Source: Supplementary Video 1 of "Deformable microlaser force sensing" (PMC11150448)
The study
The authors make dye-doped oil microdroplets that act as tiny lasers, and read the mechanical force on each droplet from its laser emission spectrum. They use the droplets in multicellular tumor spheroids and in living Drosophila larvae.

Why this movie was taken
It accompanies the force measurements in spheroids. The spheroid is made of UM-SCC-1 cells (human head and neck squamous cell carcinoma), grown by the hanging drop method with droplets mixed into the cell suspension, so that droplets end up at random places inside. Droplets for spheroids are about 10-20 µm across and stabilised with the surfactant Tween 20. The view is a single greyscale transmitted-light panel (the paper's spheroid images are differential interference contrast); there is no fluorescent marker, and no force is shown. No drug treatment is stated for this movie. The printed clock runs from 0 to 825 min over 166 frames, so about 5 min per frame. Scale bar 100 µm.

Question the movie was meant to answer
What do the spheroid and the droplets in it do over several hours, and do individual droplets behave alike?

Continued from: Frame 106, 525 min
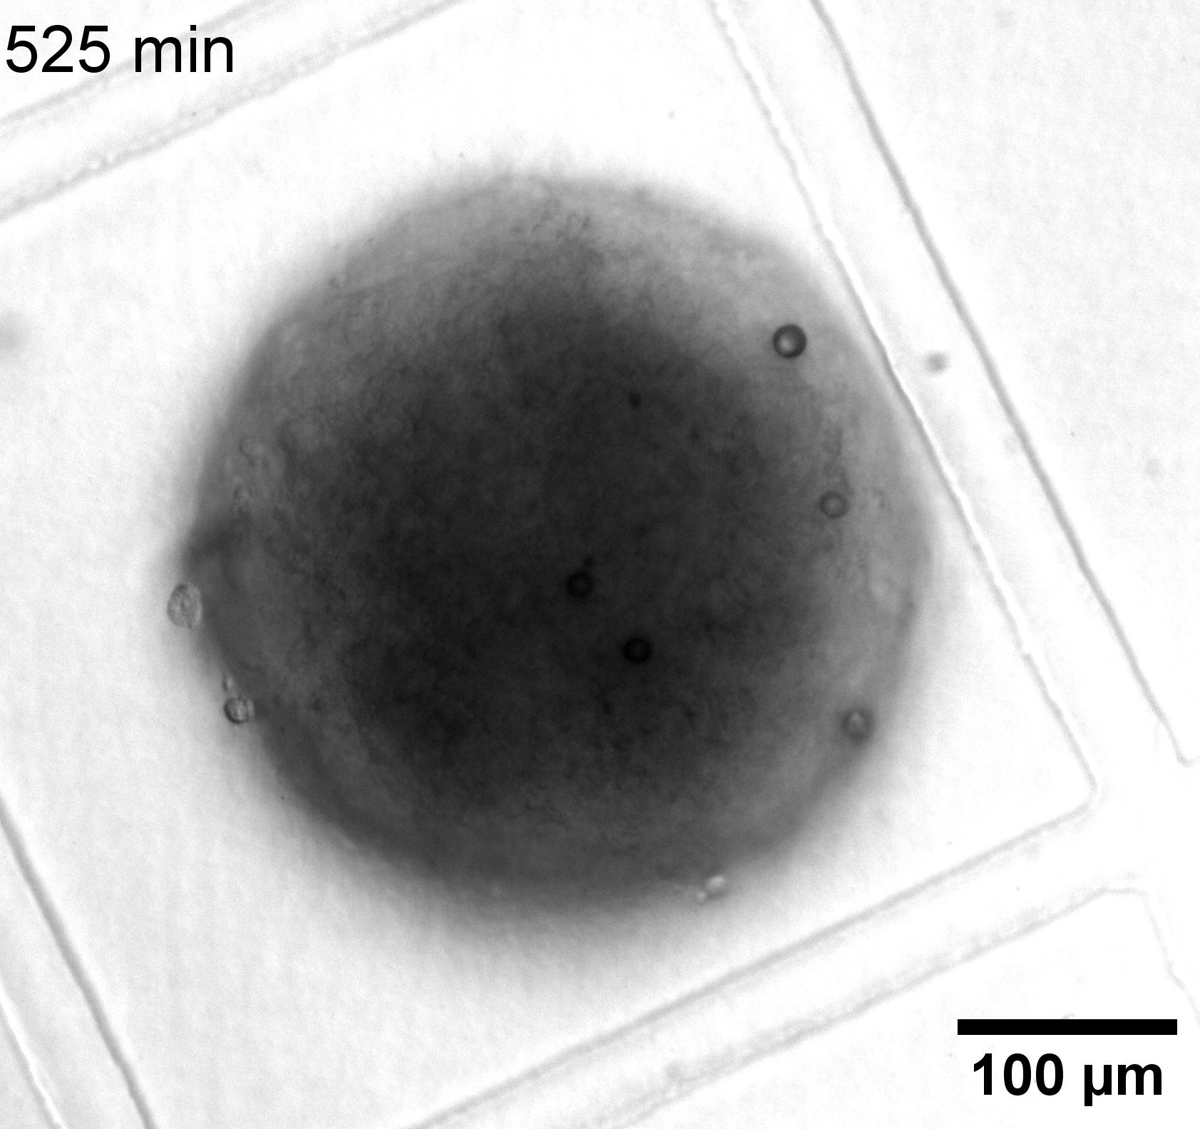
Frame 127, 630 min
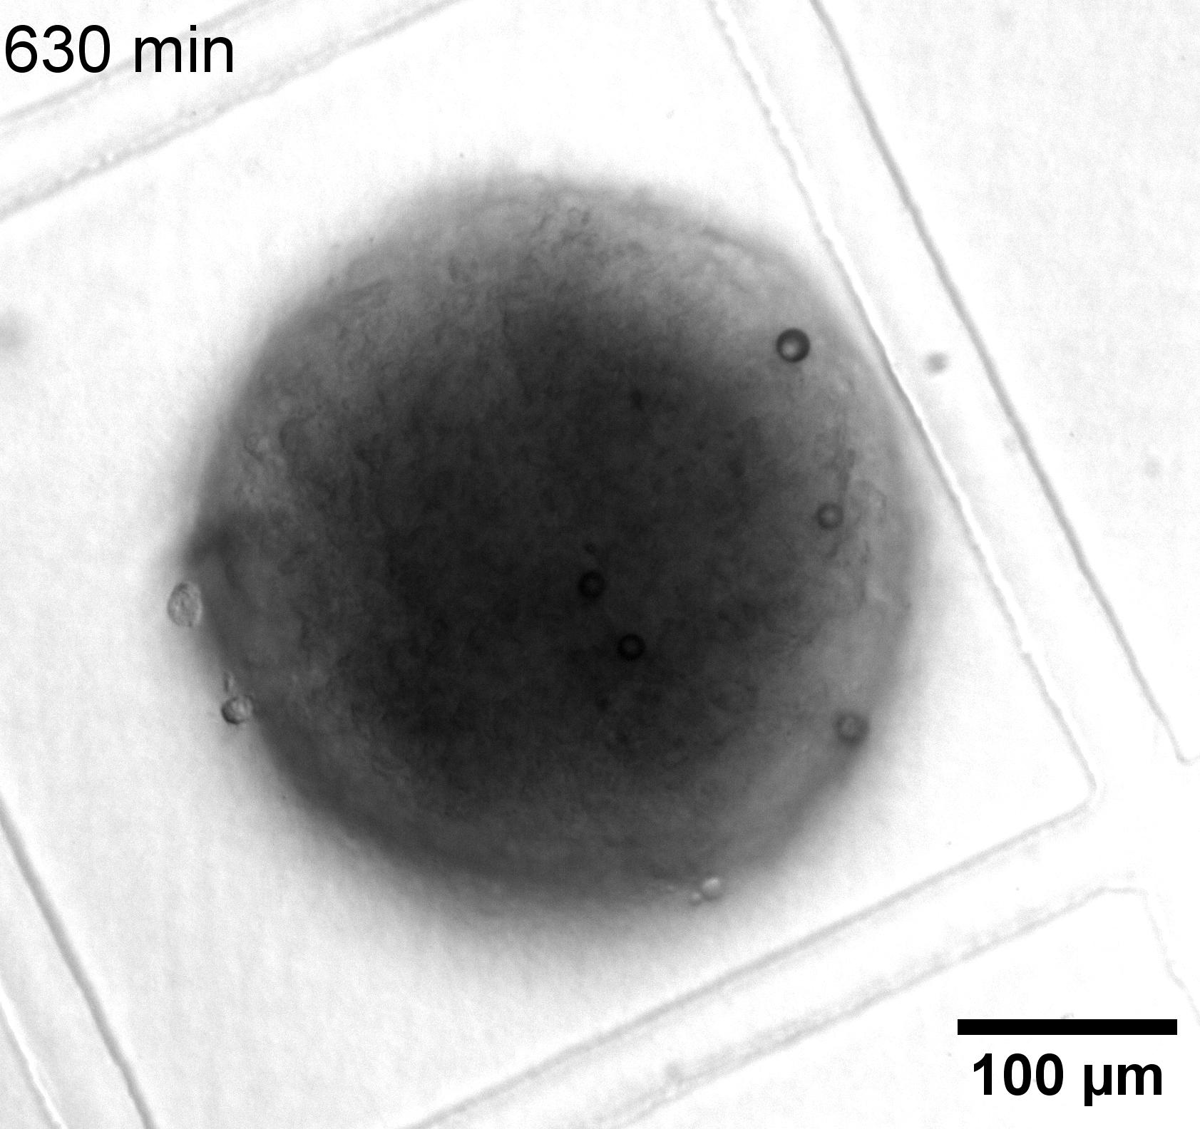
The two droplets over the core come closer together, from about 40 to 34 µm, mostly by 580 min, after which the gap changes little; the cells around them are probably sliding past one another. The central droplet contributes about 5 µm, heading toward the flank, and the other about 3 µm. The companion speck moves about 6 µm away from the second droplet, widening its distance from the central droplet from 11 to about 16 µm. Neighbours this close parting company argues against a general inward squeeze as the cause.

On the flank, cells carry the middle droplet inward and along the margin until about 595 min, then partly back outward. The upper droplet is left slightly behind. The lower droplet slides back about 4 µm along the margin, with only about 1 µm of that directed inward, so local sliding explains it better than tightening.

The rounded cell opposite has stayed attached and unsplit for over five hours, longer than mitosis usually lasts (about an hour in HeLa cells, PMC3180452), which weakens division as an explanation.

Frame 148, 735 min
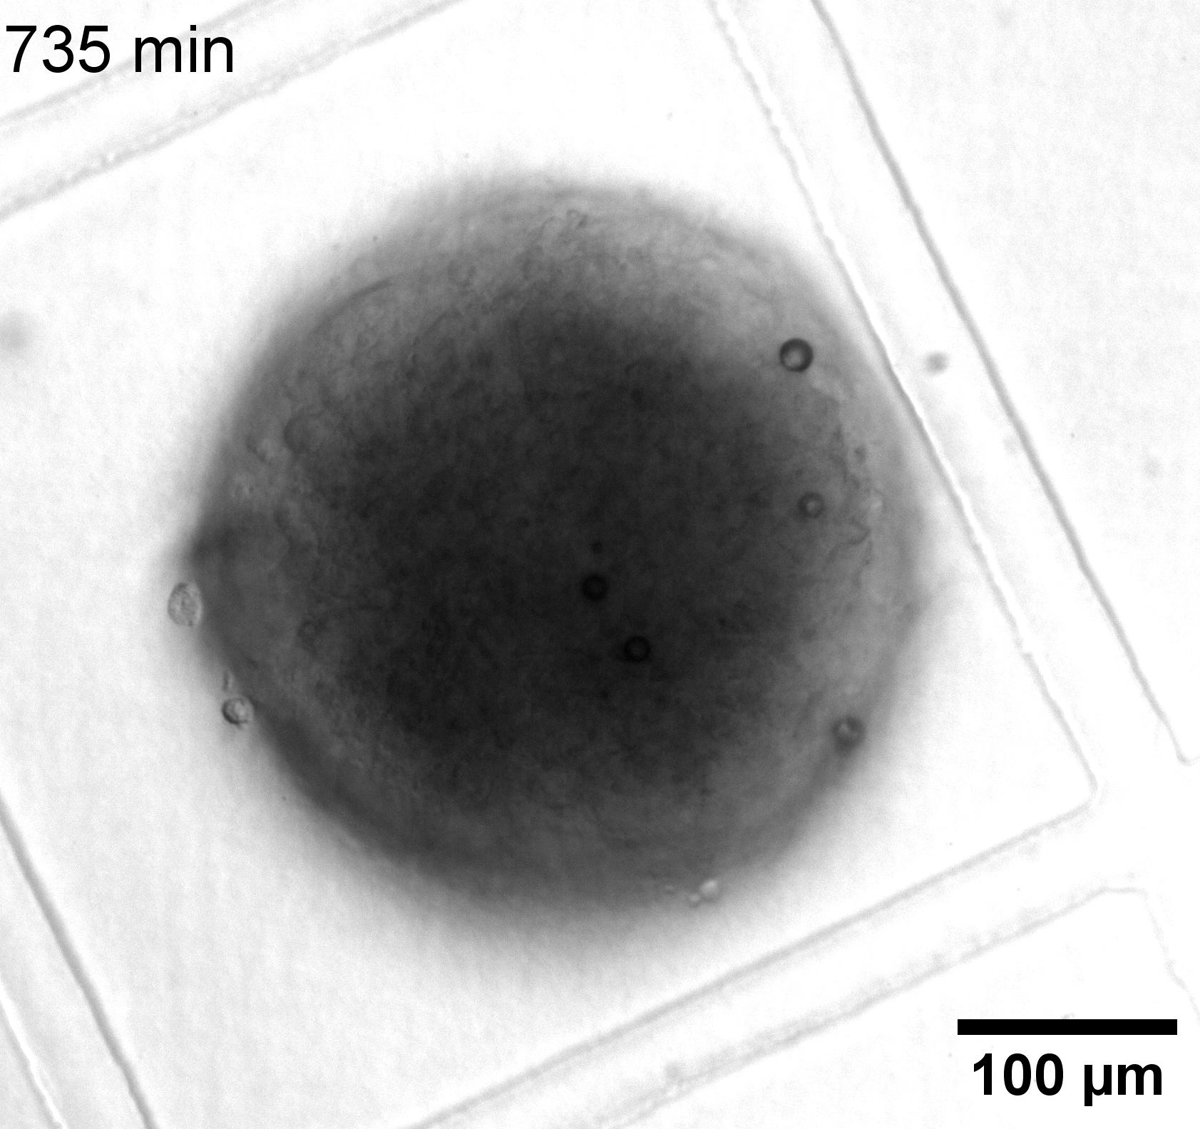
The cells on the droplet-rich flank are now doing most of the rearranging, while the core droplets mainly shift back and forth. Flank cells carry the middle droplet about 9-10 µm inward and along the margin in a gradual creep that starts after 650 min. Wavy cell outlines already lie on its outer side, and between 650 and 680 min a rounded outline swells against the droplet there as it moves off. A cell may therefore be bulging or sliding into the space between droplet and margin, or simply coming into focus; whether it pushes the droplet is not shown. The upper droplet is carried about 5 µm toward the middle one, mostly by 700 min, narrowing their separation by about 10 µm. The lower droplet moves only 2 µm, and its distance from the middle one widens, which again rules out a shared flow or rotation.

In the core, the central droplet wanders a few micrometres but ends within 2 µm of its start. The other core droplet ends about 3 µm away, yet their gap returns to 34 µm after dipping to 31 µm. Neighbouring cells are probably still pushing, without bringing the pair lastingly closer.

The spheroid's size nearly holds, and the rounded cell opposite remains attached.

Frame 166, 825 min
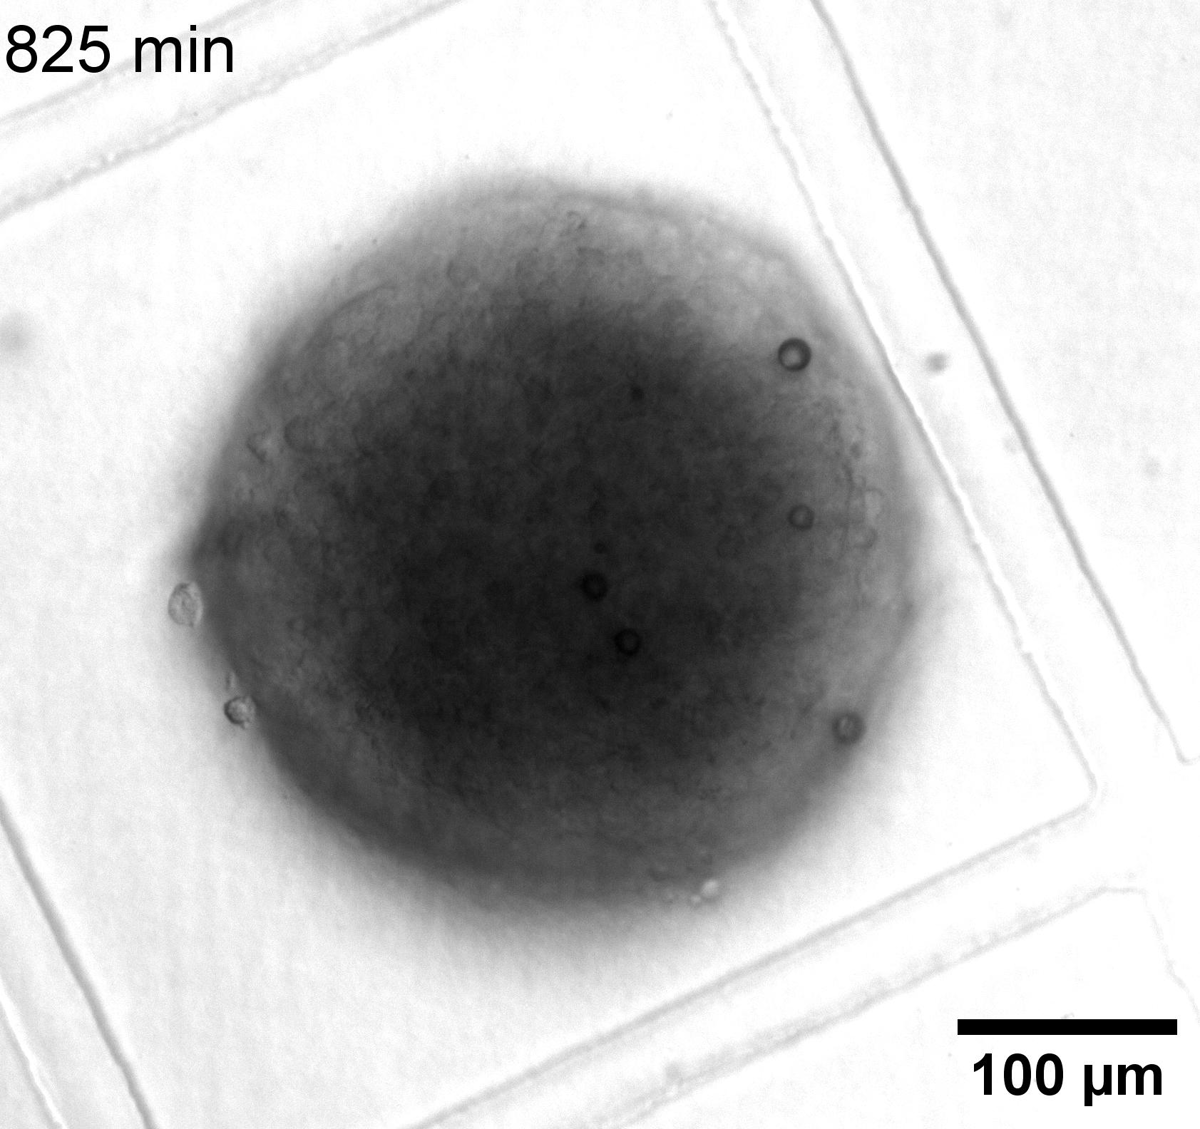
The cells keep carrying droplets locally to the end, and the middle flank droplet reverses its course along the margin. It moves away from the upper droplet, mostly by 765-780 min, pauses, then steps inward after 810 min, for a net shift of about 7 µm. The upper droplet barely moves, so their gap reopens by about 5 µm and the recent convergence was temporary. On the outer side, wavy outlines give way to distinct rounded ones, so cells there are probably shifting or reshaping, though changing depth could contribute.

In the core, the droplet beside the speck stays within about 1 µm, while the other creeps about 5 µm toward it unevenly, narrowing their gap to about 30 µm. Each droplet therefore responds to its own neighbours.

After nearly 14 hours of internal rearrangement, the spheroid ends about 5% narrower than it began, having drawn in slowly throughout. Slow compaction fits this, though cell or volume loss would look the same. The rounded cell opposite remains attached, so extrusion was never completed. Droplet motion reveals this unequal crowding, but not the force on each droplet.

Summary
UM-SCC-1 cells adhere and probably pull on one another, forming a spheroid that keeps its shape while cells move inside it. The oil droplets are passive, so their motion reports how neighbouring cells push, slide or reshape. Over 825 min the spheroid stayed whole and nearly round, with no rotation as a unit beyond about 1°. Its diameter fell gradually by about 5%, from roughly 350 to 330 µm. The blurred edge alone would be weak evidence, but cell texture inside drew together by a similar fraction, which fits slow compaction.

The central droplet travelled about 36 µm net, nearly all by 630 min, then almost stopped. Its distance to the other core droplet fell from about 74 to 30 µm. The other four moved 11-14 µm net. The middle flank droplet went out and in twice, reaching furthest outward between about 390 and 435 min and ending about 8 µm inward of its start. A cell just inside the opposite margin formed bulges from about 225 min, emerged as a rounded body by 300-315 min and stayed attached. Crawling and neighbour exchange probably drove the droplets' motion, but most cell boundaries were not resolved.

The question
The movie answers this partly. It shows clearly that droplets do not move alike. Between 0 and 420 min the central droplet moved about 26 µm, while the other core droplet moved about 6 µm. Between 630 and 825 min the central droplet moved about 1 µm net, while the middle flank droplet moved about 13 µm inward. These differences rule out rigid rotation or uniform shrinkage as the sole cause.

The spheroid's persistence is also clear. Its compaction is steady but so slow, 1% or less per interval, that it is easily missed between neighbouring time points. Depth, the movement of most cells and droplet shape are poorly resolved, and force is not shown, so unequal motion does not establish unequal force.

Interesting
1. The central droplet and its companion speck both drifted toward the flank (about 36 and 23 µm), although their spacing and orientation changed, and the droplet then stalled. Visible texture 25-40 µm away moved only about 1 µm per interval, so any cell stream was narrow or lay at another depth. The stall need not mean jamming, because the other core droplet kept moving 3-5 µm per interval. Confidence is moderate for the drift and low for its cause. Three-dimensional tracking of labelled nuclei, with and without myosin inhibition, would test it.

2. The margin drew inward, and the attached outer cell shifted about 7 µm with it, mostly by 375 min. Actomyosin tension, cell loss or volume loss could explain this. A focus shift is less likely, since the dish features stayed almost equally sharp. In tooth mesenchymal aggregates, droplets also moved inward, but while the aggregate grew (PMC5607343). Confidence is moderate for shrinkage and low for cause. Volume imaging with cell counts and blebbistatin would separate these.

3. A dark patch on the margin opposite the droplet-rich flank, slightly pointed from the start, became a clearer bump near the retained rounded cell. The margin beside it retracted about 10 µm while its tip retracted about 5 µm, so a dense or dying cell cluster may have been left protruding. Confidence is low, because it is out of focus. Live caspase and membrane-integrity dyes, with E-cadherin imaging, would show whether the cells are dying or weakly attached.

